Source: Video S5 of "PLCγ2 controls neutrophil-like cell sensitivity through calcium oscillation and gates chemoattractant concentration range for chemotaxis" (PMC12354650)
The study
The authors use human neutrophil-like HL60 cells, differentiated with DMSO, and compare control cells (CTL) with cells stably knocked down for the phospholipase PLCγ2 (plcg2kd). They test calcium signals, Ras signalling and chemotaxis in response to chemoattractants.

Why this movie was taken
To follow CAPRI, a Ras-inactivating protein with a calcium-binding C2 domain, in live cells on fibronectin-coated glass given a uniform dose of the chemoattractant fMLP (0.1 nM), added at the beginning of the movie. Top row: CTL; bottom row: plcg2kd. Green is CAPRI-GFP; red is a dye mixed with the fMLP, showing when it arrives. Top row, left to right: green, red, transmitted light, merge. Bottom row: green, transmitted light, red, merge. Confocal; printed clock 0 to 1 min, 31 frames, about 2 s apart. Printed scale bars 10 µm.

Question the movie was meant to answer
Where is CAPRI-GFP in each cell, and does its distribution change after fMLP arrives?

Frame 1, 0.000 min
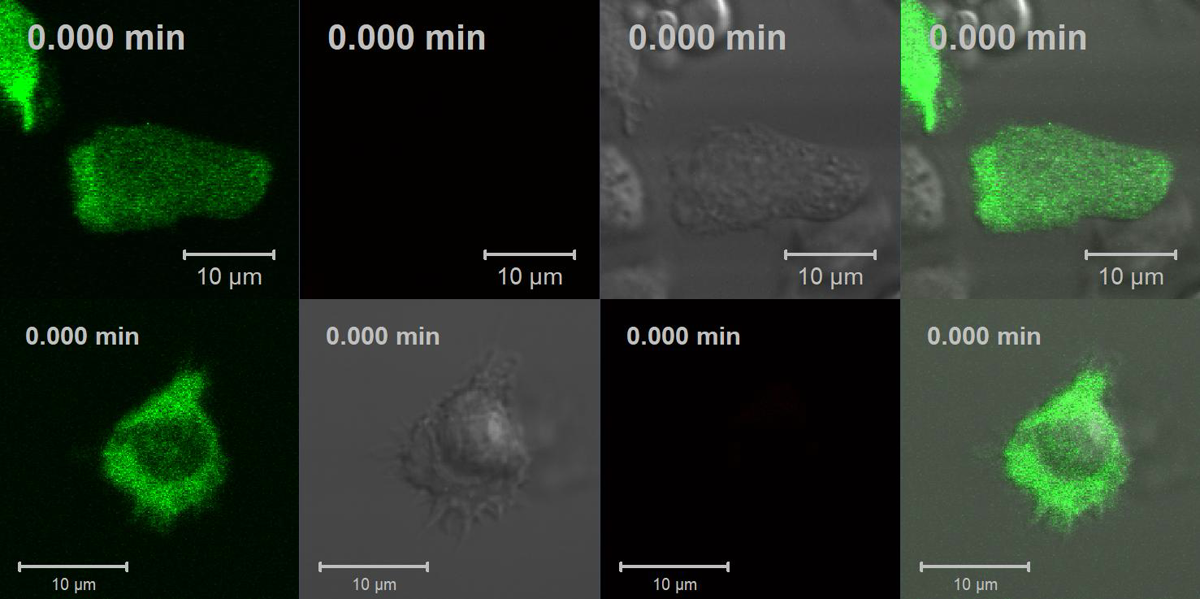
These neutrophil-like cells sense fMLP through a G protein-coupled receptor. In neutrophils generally, this receptor acts through Gi to activate Ras and PI3K, while phospholipase C makes IP3, which releases stored calcium. CAPRI is a brake on this pathway: in other work, raised calcium lets its C2 domains bind membrane phospholipids, bringing its GAP domain to Ras at the plasma membrane. The experiment asks whether 0.1 nM fMLP, a weak stimulus, moves CAPRI from cytosol to membrane, and whether that requires PLCγ2.

Both cells are still in their starting state, with essentially no tracer dye around them. The CTL cell is already elongated, about 20 µm long, so it has some shape polarity before stimulation. Its CAPRI-GFP fills the cell body and is stronger at the broad end, which could be thicker cytoplasm or a protrusion rather than true recruitment. The plcg2kd cell is more compact, with spiky projections and a blunt extension; its CAPRI-GFP occupies the cytoplasm around a dimmer central region, probably the nucleus. Neither cell shows a continuous CAPRI rim, so most of the protein appears cytosolic. Reporter level differs between cells, as a much brighter CTL neighbour shows, so each cell is best compared with its own baseline.

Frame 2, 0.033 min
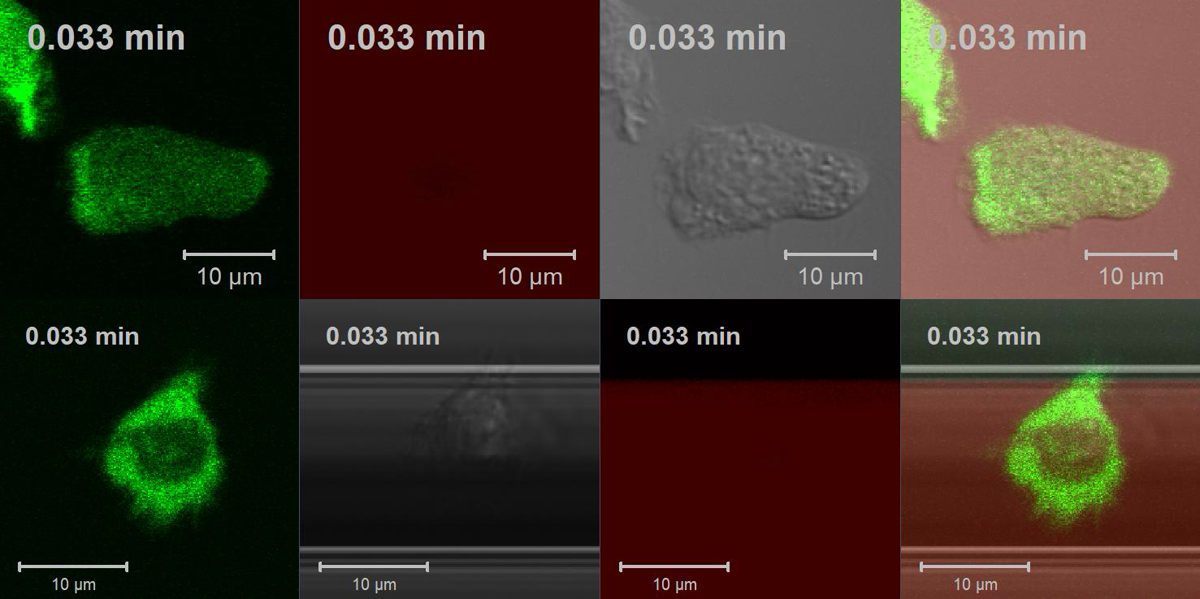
FMLP has now reached both cells, so receptor binding can begin, but CAPRI has not visibly responded. The tracer dye surrounds the CTL cell evenly. In the plcg2kd cell it appears partway through the line-by-line scan, so that cell had been exposed for less than one frame interval when imaged. The disturbed transmitted light there reflects the addition, not a change in the cell.

In CTL, CAPRI-GFP still fills the cytoplasm, with the same stronger band at the broad end. Because that band predates fMLP, it is not a response to it. In plcg2kd, CAPRI still surrounds the dim, probably nuclear, centre. Neither cell has gained a continuous membrane rim. The added fluid apparently displaced some loosely attached CTL neighbours, while both followed cells stayed in place.

This lag is expected: receptors must bind ligand, and phospholipase C must make enough IP3 to raise calcium, before CAPRI's C2 domains can engage the membrane. At 0.1 nM, receptor occupancy probably builds slowly.

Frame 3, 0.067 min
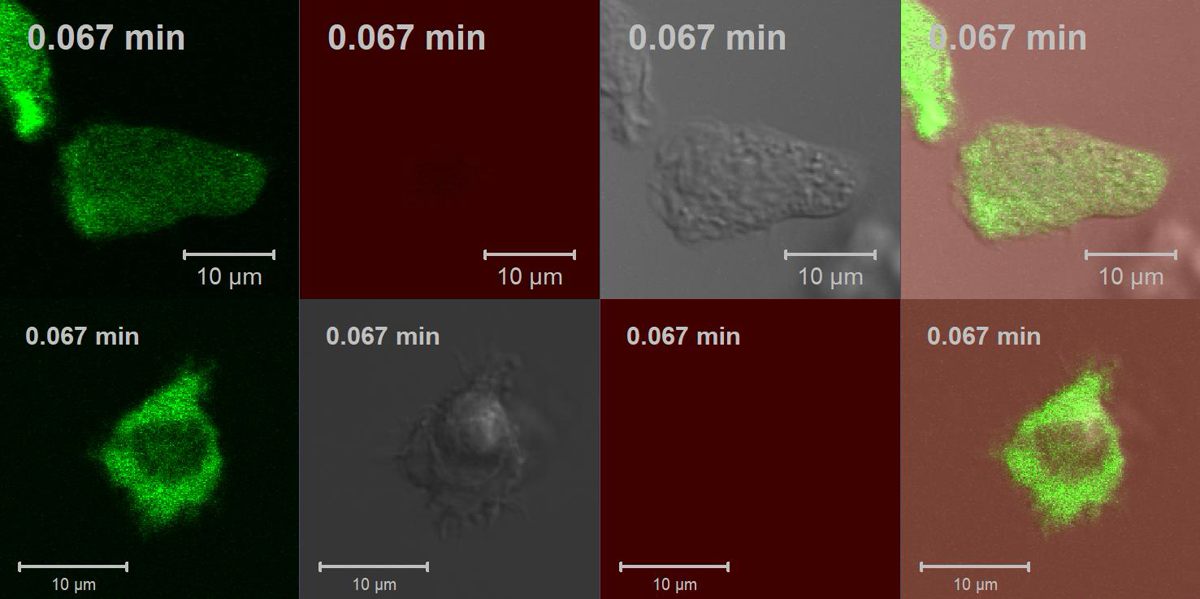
Both cells are now fully exposed to fMLP, but CAPRI still behaves mainly as a cytosolic protein about 2 s after arrival. The tracer dye is even around the plcg2kd cell, so the two cells' stimuli are now comparable. This cell's outline and spikes are almost unchanged, and CAPRI-GFP still surrounds the dim centre without gathering at the edge.

In CTL, the broad end reaches about 1 µm further outward and its CAPRI band is more diffuse, without a membrane rim. The narrow end moves slightly the same way, hinting that the broad end is the front. However, the cell was polarised beforehand, and fluid flow or a small focus change could also produce this shift.

Without a calcium reporter, the missing rim cannot distinguish calcium that has not yet risen from a rise too small to hold CAPRI's C2 domains at the membrane. No genotype difference in recruitment is visible yet.

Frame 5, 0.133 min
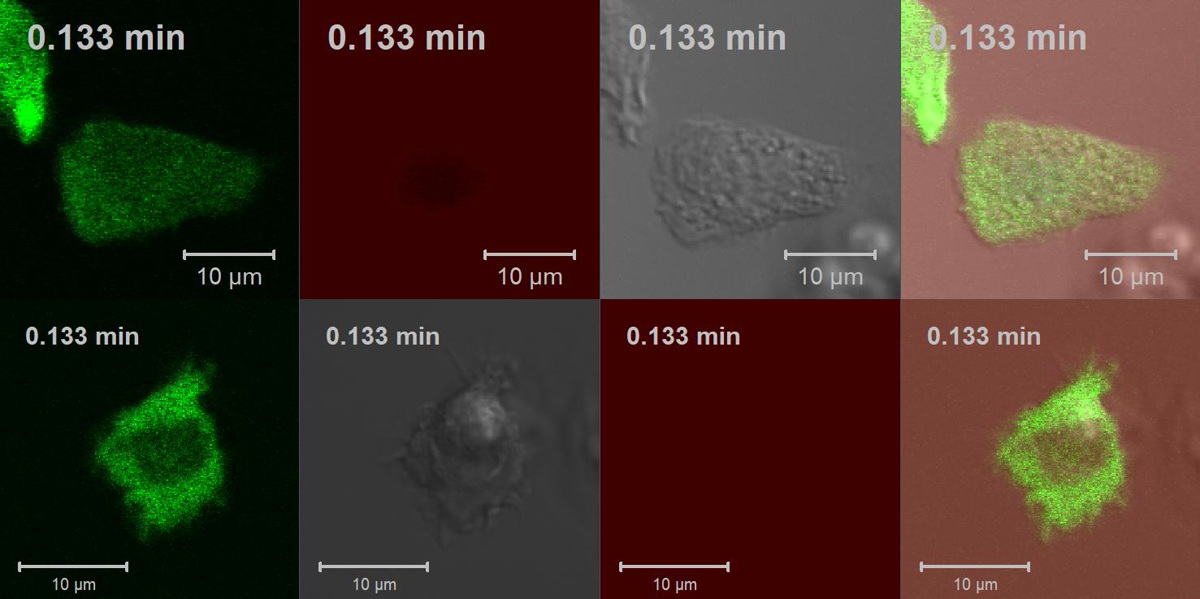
About 6 s after fMLP arrived, both cells are spreading slightly, but neither has gained a new CAPRI membrane rim. In CTL, the band at the broad end is weaker and more diffuse than before fMLP, yet it has not gone: CAPRI behind the front edge is still about 1.3 times the cytoplasm deeper in the cell. In chemotaxing HL60 cells CAPRI is known to localise at the leading front (PMC9630474), so this band could be front-associated CAPRI, although a change of focus could alter it. The narrow end tapers and draws in slightly while the broad end holds its position, which fits the broad end being the front and the narrow end a contracting rear.

The plcg2kd cell fills in between its spikes on one side and extends slightly at its lower edge, probably through actin-driven spreading, so that its outline covers about 10% more area than 4 s earlier. CAPRI enters these areas with the cytoplasm and still surrounds the dim centre, without a rim. Some capacity for shape change therefore remains after knockdown, but these movements cannot yet be attributed to fMLP.

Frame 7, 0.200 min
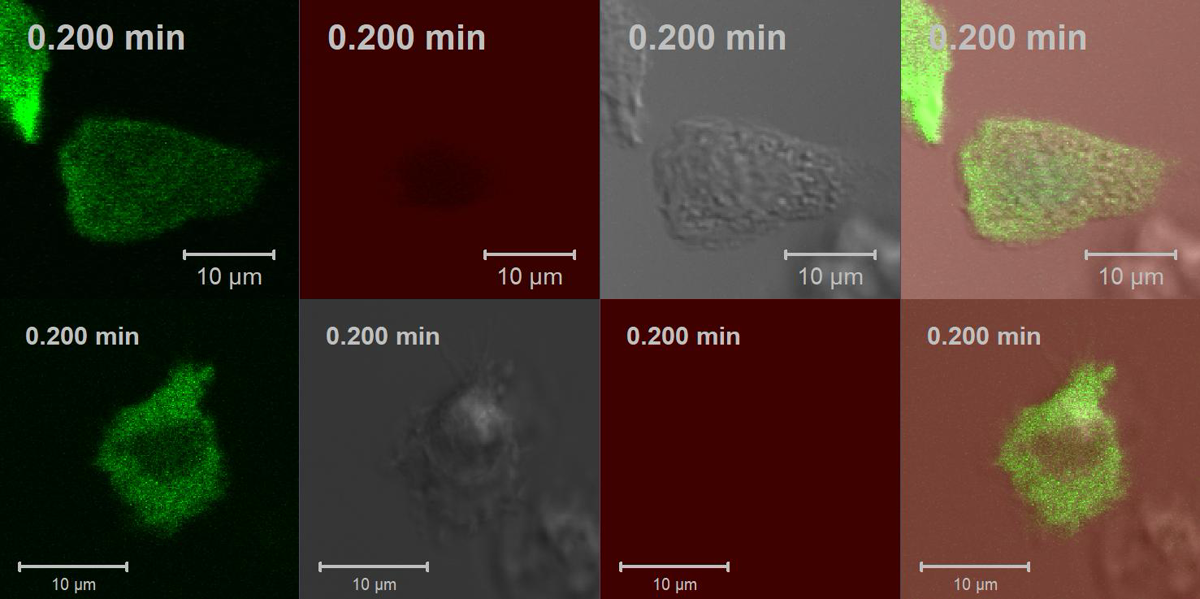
About 10 s after fMLP arrived, CTL strengthens CAPRI along its front border, while CAPRI in plcg2kd still looks cytosolic. Behind the broad end's edge, CAPRI-GFP rises from about 1.3 to nearly 1.8 times the deeper cytoplasm. This exceeds the roughly 1.5-fold band present before fMLP, and the border brightens in absolute terms over the first 2 s of this interval while the cytoplasm dims. A faint border also appears along the upper shoulder, where there was little before. The bright border excludes less tracer dye than the dimmer cell body, so it is not simply the thickest cytoplasm, although the nucleus and granules may displace CAPRI in the body. A calcium-driven C2–membrane interaction is therefore possible, as is association with ruffling, actin-rich front. The dye-excluding area has also grown, so the cell body has thickened or the focal plane has shifted, which could exaggerate the contrast. The narrow end keeps a fine tail, consistent with a rear still attached to fibronectin.

The plcg2kd cell becomes rounder as cytoplasm fills the gaps between its lower spikes, and its blunt extension persists. CAPRI dims more evenly around the probable nucleus, without a rim; its blurrier transmitted-light image suggests that defocus contributes. The cells now differ in border CAPRI, but one cell each cannot tie that to PLCγ2.

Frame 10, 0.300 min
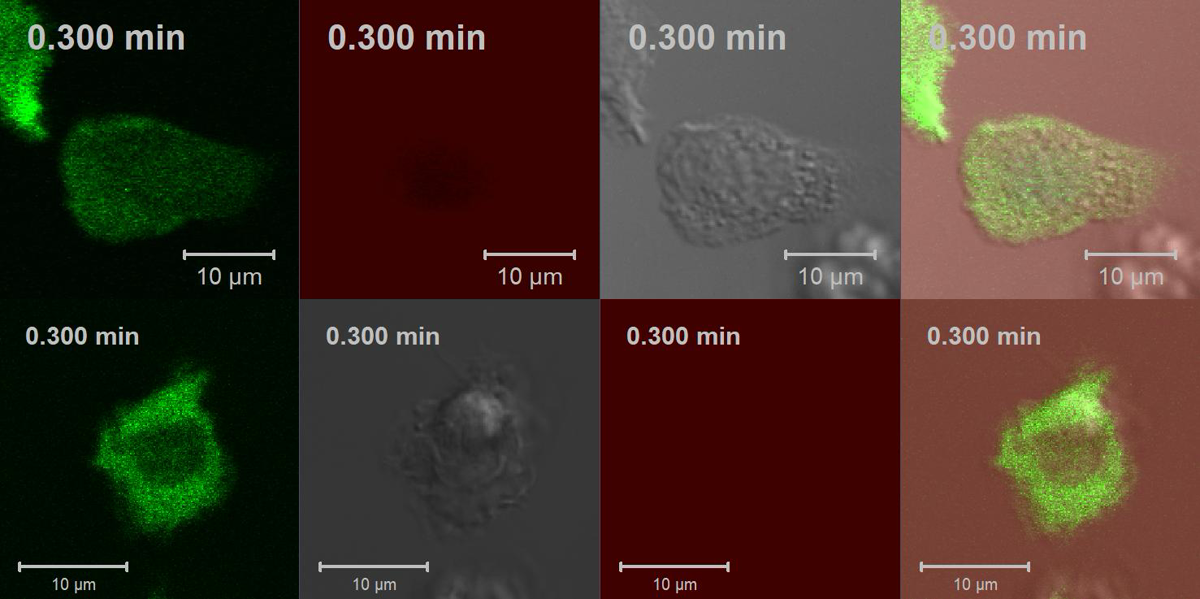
About 16 s after fMLP arrived, CTL is losing its extra CAPRI along the middle of the front but gaining it at the upper shoulder. The front-edge band peaked at nearly 1.8 times the deeper cytoplasm about 8–10 s after arrival and has relaxed to about 1.3. A transient of that kind is what brief calcium-driven recruitment could give, but its peak was only modestly above the pre-fMLP band. At the upper shoulder, a border about 1 µm thick now reaches roughly 1.5 times the cytoplasm just inside it, having brightened while the rest of the cell dimmed, so it is more than single-frame noise. Transmitted light shows a fold there, so a ruffle is likely to contribute. Most CAPRI is still cytosolic. The broad end loses its angular corners and becomes smoothly rounded, probably through cortical actin remodelling. The narrow end thins and its CAPRI signal fades, which fits a withdrawing rear or one leaving the focal plane.

In plcg2kd, CAPRI appears brighter around a larger, clearer dim centre, without edge enrichment. Transmitted light is also sharper, so the optical section has probably shifted back toward the middle of the nucleus; this supports defocus as the reason for the earlier dimming. The blunt extension narrows to a point, suggesting partial withdrawal.

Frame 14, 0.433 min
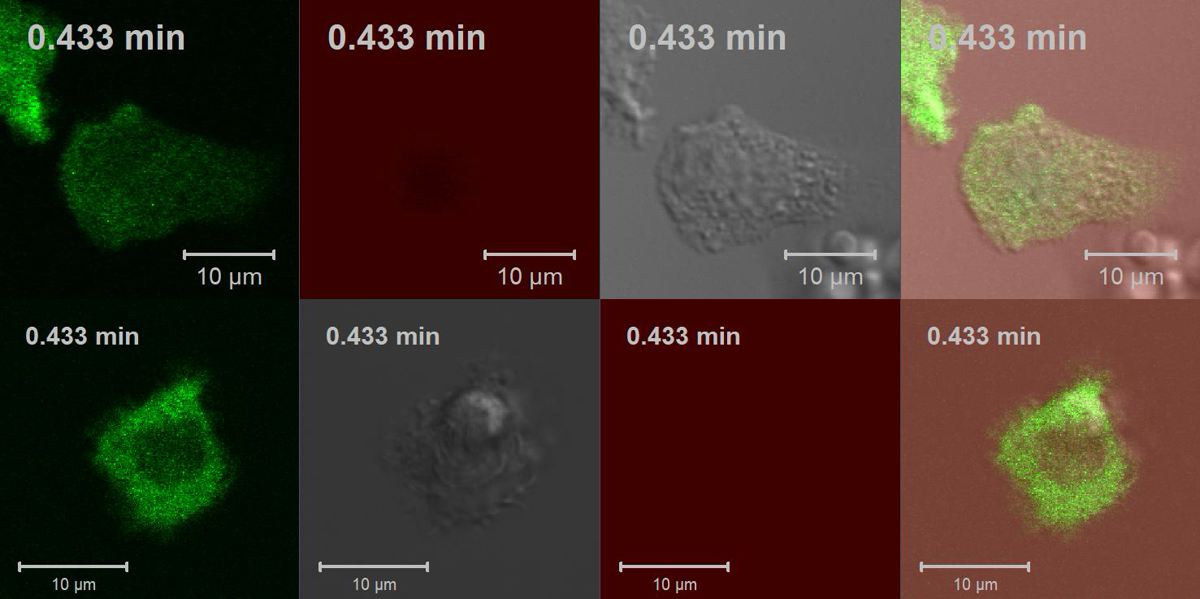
About 24 s after fMLP arrived, the CTL cell is protruding from its broad end, while CAPRI stays mostly cytosolic. A rounded knob, 1–2 µm across, grows from the upper shoulder over about 6 s, and the opposite corner also pushes outward. Actin-driven pseudopods are likely, although the knob could be a pressure-driven bleb.

The knob rises where CAPRI had gathered along the shoulder, and CAPRI fills it without a resolvable outline. The earlier enrichment may therefore have marked the site of an emerging protrusion; whether CAPRI was on its membrane or packed in its cytoplasm cannot be told at this size. Along the middle of the front the border band faded almost into the cytoplasm about 4 s ago and is now starting to return. The narrow end remains extended, so its earlier fading was probably thinning or defocus, not withdrawal. The central dye-excluding zone shrinks, fitting flattening or a lower focal plane.

The plcg2kd cell barely changes: its pointed extension persists, and CAPRI surrounds the dim centre without a rim. The cells now differ in protrusion, but one cell each cannot tie that to PLCγ2.

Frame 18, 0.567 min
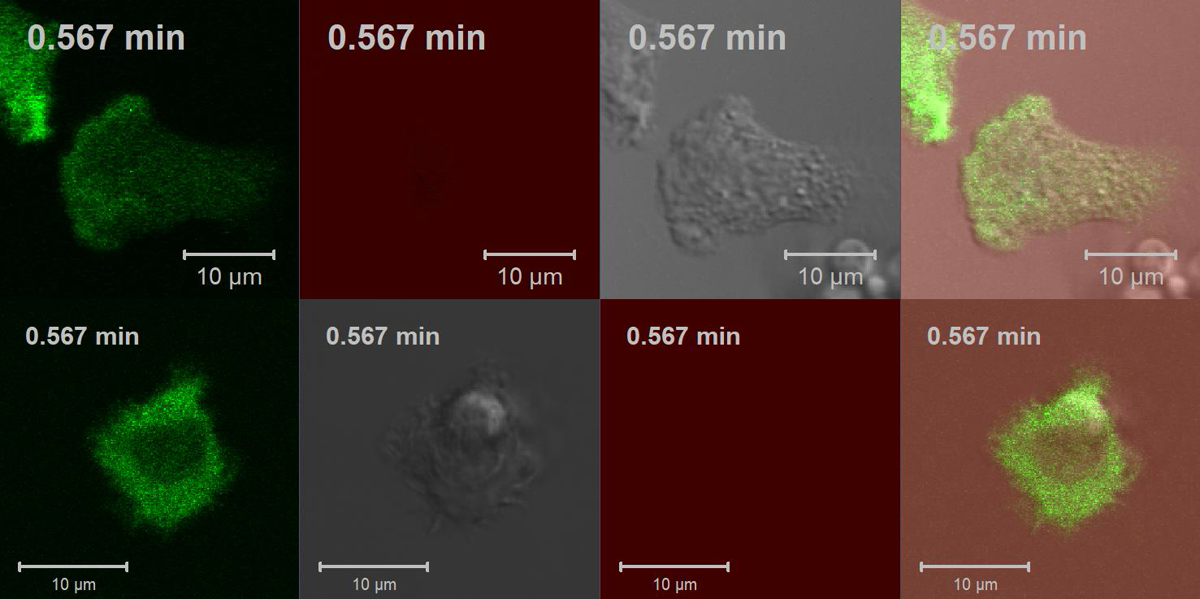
About 32 s after fMLP arrived, the CTL cell is widening its broad end sideways into two lobes, with CAPRI concentrated along its leading border. Over about 8 s the shoulder knob grows steadily into a lobe several micrometres wide, and the opposite corner rounds into a second lobe as the flank behind it draws in. The knob's steady broadening favours an actin-driven pseudopod over a bleb. The edge between the lobes barely advances, so the cell is spreading its front more than travelling. The dye-excluding zone almost disappears, consistent with flattening or a lower focal plane.

CAPRI forms a nearly continuous border from the upper lobe down the front. At the upper front it is about 1 µm thick and up to 1.8 times the signal of the body, falling to about 1.2 times by 2 µm inside. This narrow band suggests association with the front membrane or its actin-rich cortex, as known for CAPRI at the leading edge of chemotaxing HL60 cells (PMC9630474); folded membrane in a ruffle could look the same. In the lower lobe CAPRI is more diffuse.

The plcg2kd cell keeps its pointed extension and cytosolic CAPRI around the dim centre. A faint, thin fold at one side suggests slight ruffling, so its edge is not wholly inactive.

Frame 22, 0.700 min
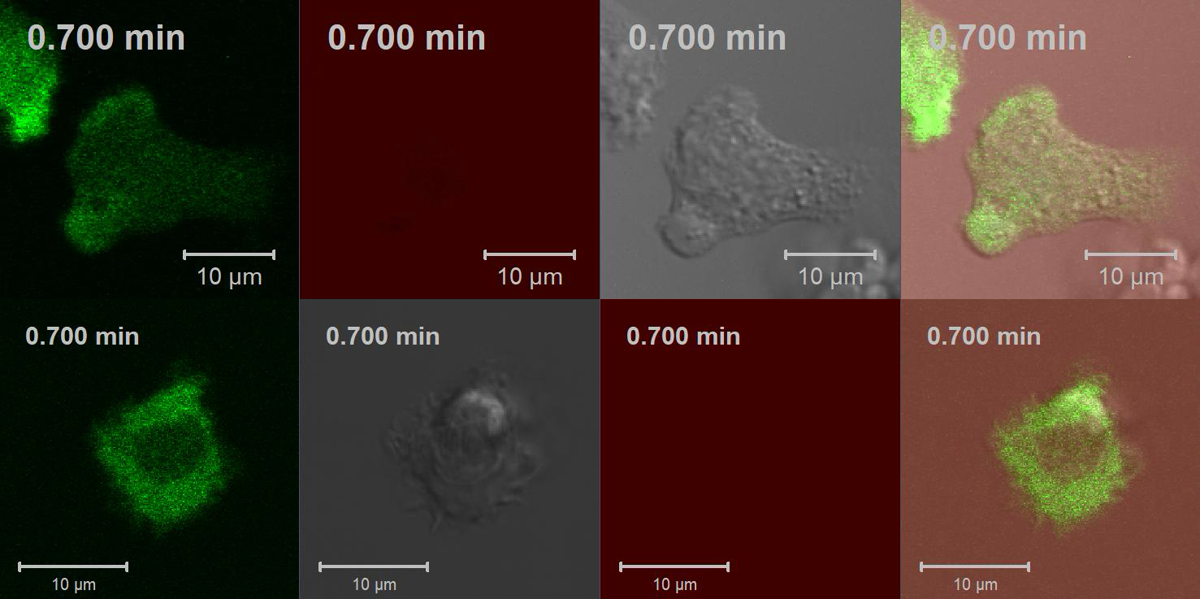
About 40 s after fMLP arrived, the CTL cell is splitting its front into two competing protrusions, and CAPRI leaves the edge that retracts between them. Over about 4 s the lower corner swells into a smooth, rounded lobe roughly 5 µm wide, while the upper lobe broadens and the edge between them draws back about 1 µm. Neutrophils often split their fronts into competing leading edges (PMC10150694), and local Ras–PI3K and actin activity may compete here, though the lower lobe's smooth, swollen shape could also be a pressure-driven bleb.

Along the retracting edge, the CAPRI border disappears, falling from about 1.3 to 0.9 times the deeper cytoplasm, while the upper lobe keeps its border at about 1.3 times the signal inside it. CAPRI at the border thus follows protruding edge more closely than the time since fMLP, which favours a link to local front activity over a uniform membrane response. CAPRI is brightest in the lower lobe, but throughout its interior and without a rim. A faint patch of dye exclusion now appears there too, so thicker cytoplasm probably explains much of that brightness.

The plcg2kd cell changes little: it keeps its pointed extension, and CAPRI stays cytosolic around the dim centre.

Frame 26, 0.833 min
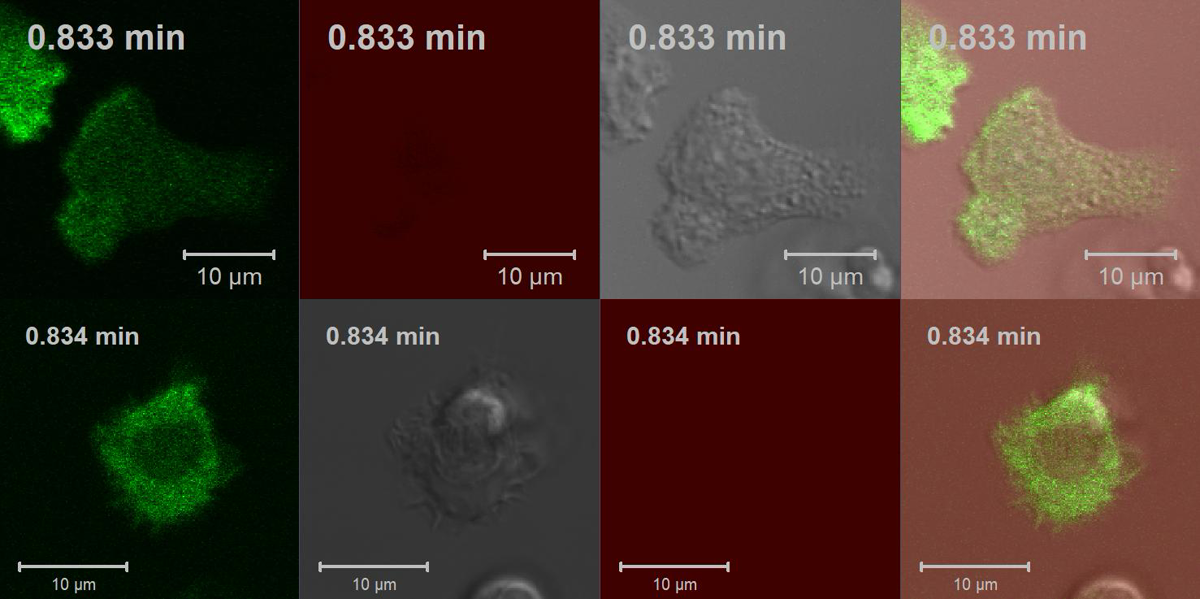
About 48 s after fMLP arrived, the CTL cell is beginning to push forward again between its two protrusions, and the lower one is filling with cell contents. The cleft reached its greatest depth, a little under 2 µm, about 2–4 s earlier; the edge between the lobes has since started to advance, narrowing the cleft against the lower lobe, which lengthens slightly. That lobe's interior, smooth before, becomes granular in transmitted light, so granule-bearing cytoplasm has probably flowed in. This fits a bleb or a swollen pseudopod better than a thin, organelle-free lamellipod. The upper lobe loses its rounded shoulder and narrows to a blunt tip.

CAPRI in the lower lobe becomes less concentrated and more even, as expected if the earlier brightness was packed cytoplasm. Along the edge that has resumed advancing, the CAPRI border returns, from below the cytoplasmic level to about 1.3 times it. A thin CAPRI line still follows the upper lobe's front, about 1.2 times the signal inside. CAPRI again marks the protruding edge, either on its membrane and cortex or in its folds.

The plcg2kd cell is essentially unchanged, with cytosolic CAPRI and no rim.

